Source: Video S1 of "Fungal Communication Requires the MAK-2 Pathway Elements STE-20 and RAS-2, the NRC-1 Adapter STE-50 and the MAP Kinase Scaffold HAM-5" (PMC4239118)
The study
Germinated spores (germlings) of N. crassa signal to genetically identical neighbours and can fuse with them, a process that depends on the MAK-2 MAP kinase cascade (NRC-1, MEK-2, MAK-2). The authors look for further proteins connected to this cascade, using affinity purification with mass spectrometry, yeast two-hybrid tests, mutants and live imaging.

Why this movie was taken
STE-50 is the N. crassa relative of budding yeast Ste50p, an adaptor of the kinase Ste11p. To see it in living cells, the authors tagged it with GFP (green) and expressed it from the ccg-1 promoter, because the native promoter gave barely any fluorescence. The exact strain background is not stated for this movie. A single panel shows two neighbouring germlings by spinning disc confocal microscopy. The methods give a 20 s capture interval for time-lapses; the printed clock (min:s) runs from 0 to about 24.5 min, which averages nearer 24 s per frame. No scale bar is visible.

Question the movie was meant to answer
Where is GFP-STE-50 within the two germlings, and does its distribution change over time?

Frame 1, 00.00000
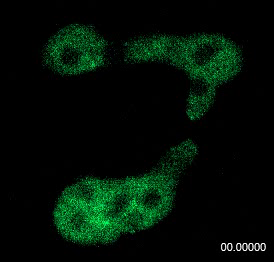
Two genetically identical Neurospora germlings are signalling across a short gap, each with a slender protrusion aimed at the other, as expected of partners homing toward fusion. In yeast, Ste50p binds the MAPKKK Ste11p and helps bring it to its activators at the membrane. STE-50 could do the same for NRC-1, which acts through MEK-2 on MAK-2. Earlier work on interacting germlings showed MAK-2 and the SO protein alternating at the two tips every few minutes, as if the cells took turns sending and receiving. The movie asks whether STE-50 joins that rhythm or stays in the cytoplasm.

At time zero the tips have not touched, and GFP-STE-50 is mostly cytosolic, filling both cell bodies and reaching into both protrusions. Neither tip carries a clear cap, so no strong recruitment is evident yet. Rounded compartments exclude the protein; they are probably nuclei or vacuoles, which this single marker cannot distinguish. A nearly signal-free stretch interrupts the upper germling, perhaps a large vacuole or a part out of focus. The lower body is brighter, but cell thickness or expression level could explain that. Because ccg-1 drives expression above native levels, a large soluble pool could hide a small tip-bound fraction.

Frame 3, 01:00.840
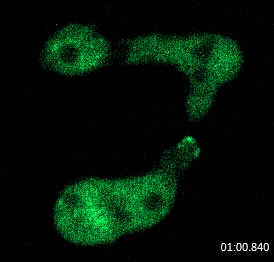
The lower germling is now gathering STE-50 at the membrane of the tip that faces its partner. A small bright spot appears at the very apex by about 30 s, and by one minute GFP-STE-50 lines the tip as a patchy crescent, brighter than the cytoplasm just behind it. A rim that outshines its own interior is hard to explain by a focus shift. The upper tip stays diffuse, so recruitment is one-sided for now.

Half a minute is too short for making new protein and maturing its GFP, so existing cytosolic STE-50 is probably diffusing in and being captured. In yeast, Ste50p binds membrane-associated Cdc42, and a similar anchor could hold STE-50 here, placing NRC-1 near its activators. Most of the protein remains in the cell bodies, so only a small fraction is engaged. One recruitment fits turn-taking but does not yet show a rhythm; that needs loss here and gain in the partner.

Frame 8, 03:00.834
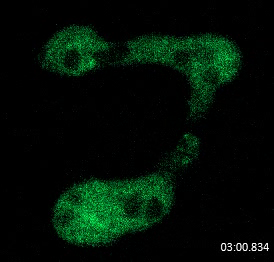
The lower germling's STE-50 cap is breaking into smaller patches, but how much protein it has released is unclear because the tip is leaving focus. The cap stays bright at the apex until about 2:00, with small patches along the flanks of the swollen tip. By 2:30 it is a weaker apical spot with a second spot at the rear of the tip, and at three minutes the apex is faint, yet still the brightest point there. Both protrusions lose about a third of their signal after 2:00, which is faster than bleaching so far and points to focal drift.

The apex had dimmed somewhat more than its surroundings by 2:30, so partial release is plausible. It could follow if the membrane anchor weakens, perhaps through feedback; in yeast, the MAP kinase Hog1 phosphorylates Ste50p and dampens its pathway. The patches may be separate membrane-bound complexes: the cascade scaffold HAM-5 also forms puncta at interacting tips (PMC4238974).

The lower tip advances slightly toward its partner between 0:30 and 2:30, probably by growth. The upper tip stays diffuse and the gap remains open, so turn-taking is still untested.

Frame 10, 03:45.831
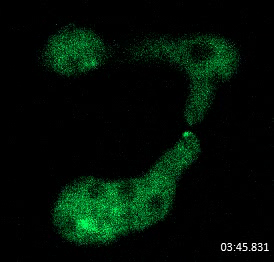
The lower germling still holds STE-50 at the very apex of its tip, as a compact spot facing the partner, while the upper tip contains only diffuse protein. The spot far outshines the cytoplasm just behind it, so a small pool is probably bound at or near the membrane, but it covers much less of the tip than the earlier crescent.

The spot was still faintly present at three minutes and disappeared only at 3:15, when the whole protrusion almost vanished. It returns at the same apex once the protrusion fills again, so the pool most likely persisted through a focal drift instead of being released and rebuilt. The excluded compartments look different in both cells afterwards, as expected of a new focal plane. The upper tip's sudden approach comes with that shift and cannot be read as growth, whereas the lower apex only continues its slow advance.

Shrinkage from crescent to spot could mean that the membrane site is contracting or that binding is weakening. Turn-taking remains untested without recruitment in the upper tip.

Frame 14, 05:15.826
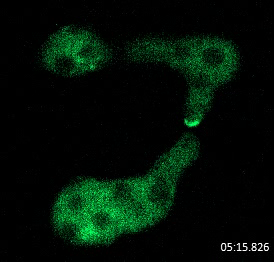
STE-50 recruitment has now switched partners: the lower germling lets go of its apical pool, and the upper germling gathers its own. The lower spot holds through 4:00, is only a trace by 4:30 and is gone by 5:00. The upper tip shows its first patchy cap at 5:00, and 15 s later STE-50 forms a sharp crescent there, facing the partner. Both protrusions stay visible along their length and keep nearly the same brightness, so a focus shift is unlikely to explain opposite changes at the two tips.

Loss and gain fall within about 30 s, with no interval here in which both tips are clearly empty. A gap still separates the cells, so the upper cap most likely comes from that cell's own cytosolic pool, captured quickly at the membrane. A diffusible signal probably links the two switches; its identity is unknown here. The exchange fits turn-taking as described for MAK-2 and SO, but this single marker cannot show which of them STE-50 accompanies.

If the lower spot persisted through the focus drift, recruitment there lasted about four minutes. One exchange is not yet a rhythm; the lower tip must regain STE-50.

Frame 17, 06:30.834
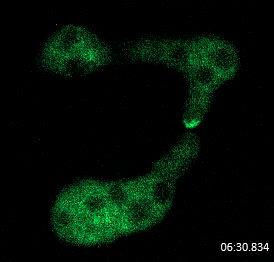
The upper germling is holding STE-50 at its tip while the lower tip stays empty, so the exchange has settled into a sustained phase. The upper cap has lasted about 90 s since it first appeared; it changes from a thin, sharp crescent to a thicker, more broken band by 6:30, but still clearly outshines the cytoplasm behind it. STE-50 in a membrane-bound pool probably turns over continually, so the cap could last even if single molecules stay only briefly. The patchiness may mean that binding sites are clustering or starting to weaken, though a slight tilt of the tip would look similar.

Deeper in both cells, the compartments that exclude STE-50 rearrange within tens of seconds, and one now sits at the base of the upper protrusion. Organelle movement or small focus changes could explain this. The lower cell body's bright patch disperses as its compartments shift, so it was probably cytosol crowded between them, not a signalling site.

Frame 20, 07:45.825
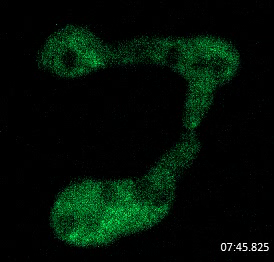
The upper germling is now releasing STE-50 from its tip, so recruitment there is also transient. The cap dims sharply between 6:30 and 7:00, is a broad, patchy band at 7:15, and by 7:45 only a small spot at the apex still outshines the cytoplasm. The protrusion behind it stays visible and no dimmer, so bleaching or focus loss is unlikely to explain this. The pool lasted a little under three minutes, and the bound protein probably rejoined the cytosol as its membrane anchor shrank or weakened.

The lower tip has not regained STE-50, so neither tip now carries a strong pool. That differs from the first exchange, in which the upper cap was already forming as the lower spot disappeared. Release may therefore run ahead of the partner's recruitment by different amounts, and the rhythm still awaits a second lower cap.

The tips now nearly meet, with faint signal bridging the former gap. Slight tip growth could produce this, as could tilt or blur. Contact is therefore possible, but nothing shows that the cells have fused, and one shared marker cannot reveal cytoplasmic mixing.

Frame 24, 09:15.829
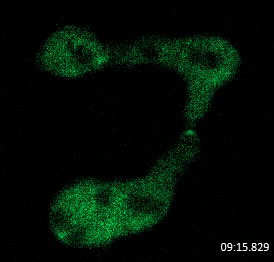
The lower germling has recruited STE-50 to its tip again, completing the return half of the exchange: lower, upper, and now lower. The last upper spot fades by about 8:00, and neither tip holds a clear pool at 8:30. By 9:00 a spot marks the lower apex, which widens by 9:15 into a small cap facing the partner, while the upper tip holds only diffuse protein. This pool sits on the lower side of the contact zone, so it is not the upper spot persisting.

The two lower onsets are about 8.5 minutes apart, with the upper onset roughly midway. That spacing resembles the alternation reported for MAK-2 and SO, and now supports a rhythm, although one full cycle cannot establish its regularity. Each cell probably resets its membrane binding sites before responding again, which would explain the lull between turns.

The tips remain very close, yet their pools still switch separately; this gives no sign of fusion but does not exclude contact.

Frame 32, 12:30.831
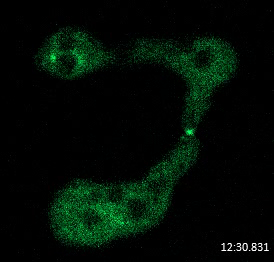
The germlings now concentrate STE-50 in a compact spot where their tips meet, and the upper cell may be starting its next turn there. The lower cap tightens into a spot by 9:45, weakens at 10:30 and recovers by 11:00; the lower protrusion also dims around 10:00 to 10:30, so focus may contribute to that dip. The spot weakens again at 12:00 while both cytoplasms hold steady, which looks more like real release, and then nearly doubles in peak brightness by 12:30.

That places the rise about seven and a half minutes after the upper germling's first cap, close to when its next turn would fall. The spot barely moves, but the upper protrusion's signal now reaches it, so the lower cell may be handing over to the upper one, or both may be recruiting STE-50. In earlier work NRC-1, MEK-2 and MAK-2 gathered at the contact site once germlings touched (PMC3447951); a lasting pool would be needed to show this here. Nothing yet shows a pore.

Bright puncta come and go among the excluded compartments in the upper cell body. They resemble the puncta that HAM-5 forms near nuclei (PMC4238974), but could also be crowded cytosol or clusters of overexpressed protein.

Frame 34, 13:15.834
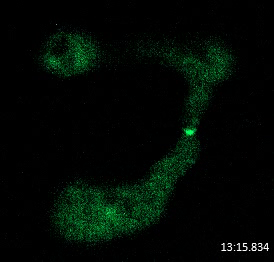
The upper germling is probably taking its second turn, gathering STE-50 as a cap pressed against its partner. The compact spot of 12:30 is larger by 13:00, and by 13:15 it is a short, bright bar across the junction whose ends bend up along the sides of the upper tip. That is the curve of a cap seated in the upper apex, as in that cell's first turn, whereas the lower cell's caps curved the other way. About eight minutes separate the two upper onsets, which also suits a turn in the same rhythm.

The cell bodies dim over the same interval and their excluded compartments blur, so the focal plane has probably moved. That makes it hard to say how much STE-50 was added, but bleaching or a general rise in signal cannot explain opposite changes at the junction and in the cytoplasm.

The two membranes are too close to separate here, so the lower cell may contribute as well, and the assignment rests on shape. Persistence beyond the earlier turns of about three to four minutes would favour a contact-site assembly, as reported for the MAK-2 cascade (PMC3447951). There is no sign of a pore yet.

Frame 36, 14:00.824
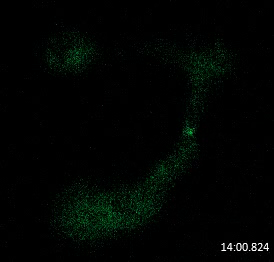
The germlings keep a remnant of STE-50 where their tips meet, and its fading is mostly matched by fading of both cells. The bar narrows to a compact spot by 13:45 and is weak at 14:00, though it still outshines the cytoplasm on either side and has not moved.

Both cells lose more than half of their cytoplasmic signal over the same 45 s, and the excluded compartment in the upper spore body loses its outline. That points to focal drift more than bleaching, which should not accelerate so suddenly. The junction also loses a little more than half, no more than the cytoplasm, so these frames give no separate evidence that STE-50 is being released.

If some release is hidden in this, the upper cell's turn may be ending; if not, its cap or a shared contact-site pool is intact but out of view. Recovery of the spot together with the cytoplasm would favour the second. Nothing indicates a fusion pore.

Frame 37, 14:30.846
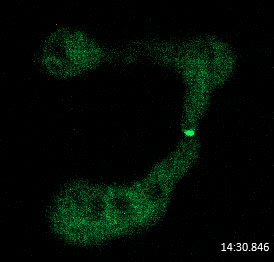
The germlings still hold a dense STE-50 pool where their tips meet, so the fading at 14:00 was mostly focal drift and not release. Both cytoplasms brighten again within 30 s and the excluded compartments regain their outlines, while the contact spot returns in the same place as a short, intense bar. Its total signal is close to that at 13:15, when the cytoplasm was similarly bright, so there is little sign of loss or growth in between.

The bar outshines the cytoplasm on either side by far, so cytosol simply crowded between the tips cannot explain it. It adjoins the upper cell's cytoplasm, with dimmer space below, and its ends still rise along the sides of the upper tip. STE-50 is therefore probably still captured mainly on the upper membrane, perhaps keeping NRC-1 concentrated there, although the lower membrane could share it.

The junction has now carried this pool for at least two minutes since 12:30, still within the length of one earlier turn, so a continuing upper turn explains it as well as a lasting contact-site assembly does. It shows no gap that would suggest a pore.

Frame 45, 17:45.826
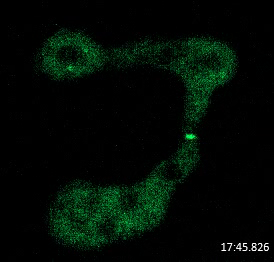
The germlings keep STE-50 at their contact site while the pool appears to pass from the upper membrane toward the lower one. Until 15:15 the bar hugs the upper tip with raised ends; by 16:00 the ends are gone, and the junction has lost about a quarter of its signal, or a third by 16:30, with the cytoplasm undimmed. The flatter bar then moves toward the lower cell by more than the cells themselves drift. At 17:45 the lower cytoplasm reaches it and the upper protrusion fades just above. An upper turn of about three minutes overlapping with the lower cell's next turn, due near 17:30, would produce this. Bulging or tilt of the junction could also move the bar.

The junction has carried a pool for over five minutes since 12:30, longer than any single turn before contact. This persistence fits the accumulation of the MAK-2 cascade kinases at the contact site (PMC3447951), but does not mean that alternation has stopped: in the study's HAM-5-GFP pair, puncta keep alternating between the cell bodies while the contact bar stays lit.

In the lower germling, a STE-50-excluding compartment advances from the base of the protrusion to about halfway to the junction. It is perhaps a nucleus, since round labelled nuclei of comparable size occupy other germlings of the study, but a vacuole is possible. Nothing visibly crosses the bar.

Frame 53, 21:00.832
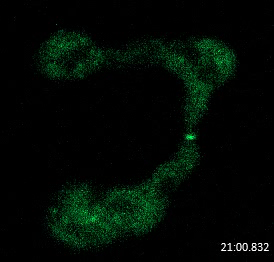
The germlings still keep STE-50 at their contact site, now more than eight minutes since 12:30 and about twice the longest single turn before contact. The bar lies flat across the junction and adjoins the lower cell's cytoplasm, so its shape no longer shows which cell holds it, and turns could still alternate beneath it. The pool is bright through 19:15, dips at 19:45, largely returns by 20:00 and then declines a little to 21:00. At 19:45 the cytoplasm on both sides of the bar dims too while the cell bodies do not, so a local tilt of the neck may explain that dip. The later, smaller decline could be partial release, bleaching or focus, since the cell bodies also blur by 20:30.

The STE-50-excluding compartment in the lower protrusion withdraws: it lingers about midway along the protrusion at 18:00, slides back by 19:15 and reaches the shoulder of the cell body by 19:45. Its earlier advance was therefore not a one-way delivery to the junction. By 21:00 a fainter one is entering the base again. A similar compartment sits near the base of the upper protrusion around 19:00 but does not travel down it. Transport along the cytoskeleton or local cytoplasmic flow could move them. Nothing crosses the junction, so a pore remains undemonstrated, though a small one could go unseen.

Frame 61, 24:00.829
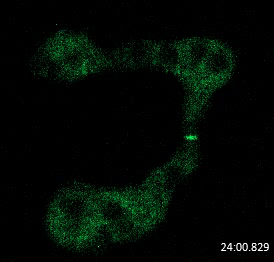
The germlings keep STE-50 anchored where they meet, now for more than eleven minutes since 12:30, and appear to add to the pool early in this interval. The junction gains more than a third of its signal within 15 s at 21:15, becoming a bright bar that lasts through 23:00. The cell bodies and the cytoplasm beside the bar do not brighten with it, so focus alone is a weak explanation, although a thin membrane layer is especially sensitive to it. Renewed recruitment is plausible, and about eight to nine minutes after the upper cell's probable second onset it could be another turn of that cell, but the flat bar gives no side.

By 23:45 the bar is thinner and somewhat dimmer, but still far outshines both cytoplasms. Its flat shape fits STE-50 bound along appressed membranes, on one side or both. The bar shows no gap, and nothing visibly crosses it, which argues against a wide pore but cannot exclude a small one.

STE-50-excluding compartments keep shifting in both cells, and one again advances along the lower protrusion, so intracellular movement continues. A small spot recurs at the edge of the upper spore body, far from the junction; it may be a cluster of overexpressed protein or a signalling punctum, and its function is unknown.

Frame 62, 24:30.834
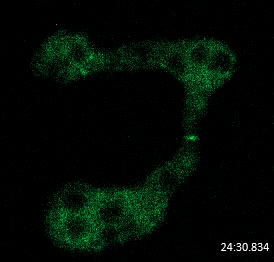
The germlings still hold STE-50 at their junction, now twelve minutes after 12:30, but the bar is dimmer than at 24:00. Both cell bodies brighten over the same 30 s and their excluded compartments sharpen, so bleaching cannot explain the loss. Some STE-50 may be leaving, but a focal plane moving toward the cell bodies would give the same opposite changes, and the cytoplasm right beside the bar dims as well.

The STE-50-excluding compartment in the lower protrusion sits slightly farther from the junction, and nothing visibly crosses, so fusion remains undemonstrated. A second small spot appears near the recurring one in the upper spore body; its meaning is unknown.

Overall, STE-50 stays largely cytosolic while a small pool alternates between the tips, lower, upper and lower, then forms a contact pool that first curves around the upper tip like another upper turn. After that the bar lies flat and persists, and this marker cannot show whether turns continue beneath it. The rhythm resembles that of the MAK-2 cascade and fits an adaptor bringing NRC-1 to the signalling membrane, though neither MAK-2 nor NRC-1 was imaged here.

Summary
Two *Neurospora* germlings exchange signals across a gap, and each draws a small part of its mostly cytosolic STE-50 to the tip facing its partner. The lower germling forms an apical cap from 0:30 and loses it between 4:00 and 5:00, with focal drift near 3:15 obscuring part of this turn. The upper germling gathers its own cap by 5:00, sharp at 5:15 and gone by about 8:00. After a brief lull, the lower tip recruits again at 9:00, giving onsets about 8.5 minutes apart, close to the 8-minute cycle reported for the MAK-2 cascade (PMC4238974). Speed and location suggest capture of existing protein at the membrane, probably to place NRC-1 near its activators, as Ste50p does for Ste11p in yeast.

Once the tips meet, the pool no longer empties. From about 12:30 to 15:15 it curves around the upper tip, probably a second upper turn, then partly fades, flattens and shifts toward the lower cell by 17:45. It persists as a bar to 24:30, with a marked rise at 21:15. Some dips coincide with focal drift, notably at 14:00, but not all. No pore or cytoplasmic mixing is demonstrated.

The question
GFP-STE-50 is mainly cytosolic and excluded from rounded compartments, and its distribution does change. A small pool appears at the lower tip (0:30), the upper tip (5:00), the lower tip again (9:00), then at the contact site, first probably on the upper side (12:30 to 15:15) and later on an unresolved side (to 24:30). The movie answers the question clearly for location and change. It answers only partly for rhythm: it shows about one and a half clear cycles' worth of turns in one pair, and only the pool's shape assigns the turn after contact. It cannot show whether the later contact pool lies in one cell or both, or whether STE-50 travels with MAK-2 or SO, since neither was imaged. Expression from ccg-1 may alter how much stays cytosolic.

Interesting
1. *The exchanges differ in overlap.* The first hands over within about 30 s, with a lower trace at 4:30 and an upper cap at 5:00. The second leaves neither tip with a clear pool at 8:30. Release and the partner's recruitment may be only loosely coupled. Confidence is low, with two exchanges sampled every 15 to 30 s. Faster, multi-plane imaging of many pairs, with inhibitable MAK-2, would test this.

2. *Turns may continue beneath a lasting contact pool.* The pool lasts twelve minutes, against at most about four before contact, yet it starts with the shape of an upper cap and later shifts toward the lower cell. In the study's HAM-5-GFP movie, puncta keep alternating between the cell bodies while the contact bar stays lit. Confidence in persistence is high, in the upper turn moderate, in later turns low. Pairing a GFP-STE-50 germling with one expressing a red-tagged version would assign sides; cytoplasmic mixing would time fusion.

3. *Compartments excluding STE-50 move into the lower protrusion, back, and in again* (14:30 to 24:00), reaching about halfway to the junction or a little farther. They are perhaps nuclei, like the round labelled nuclei in other germlings of the study, but could be vacuoles. Confidence in movement is moderate to high, in identity low. Nuclear and vacuolar markers, with microtubule or actin inhibitors, would distinguish these.

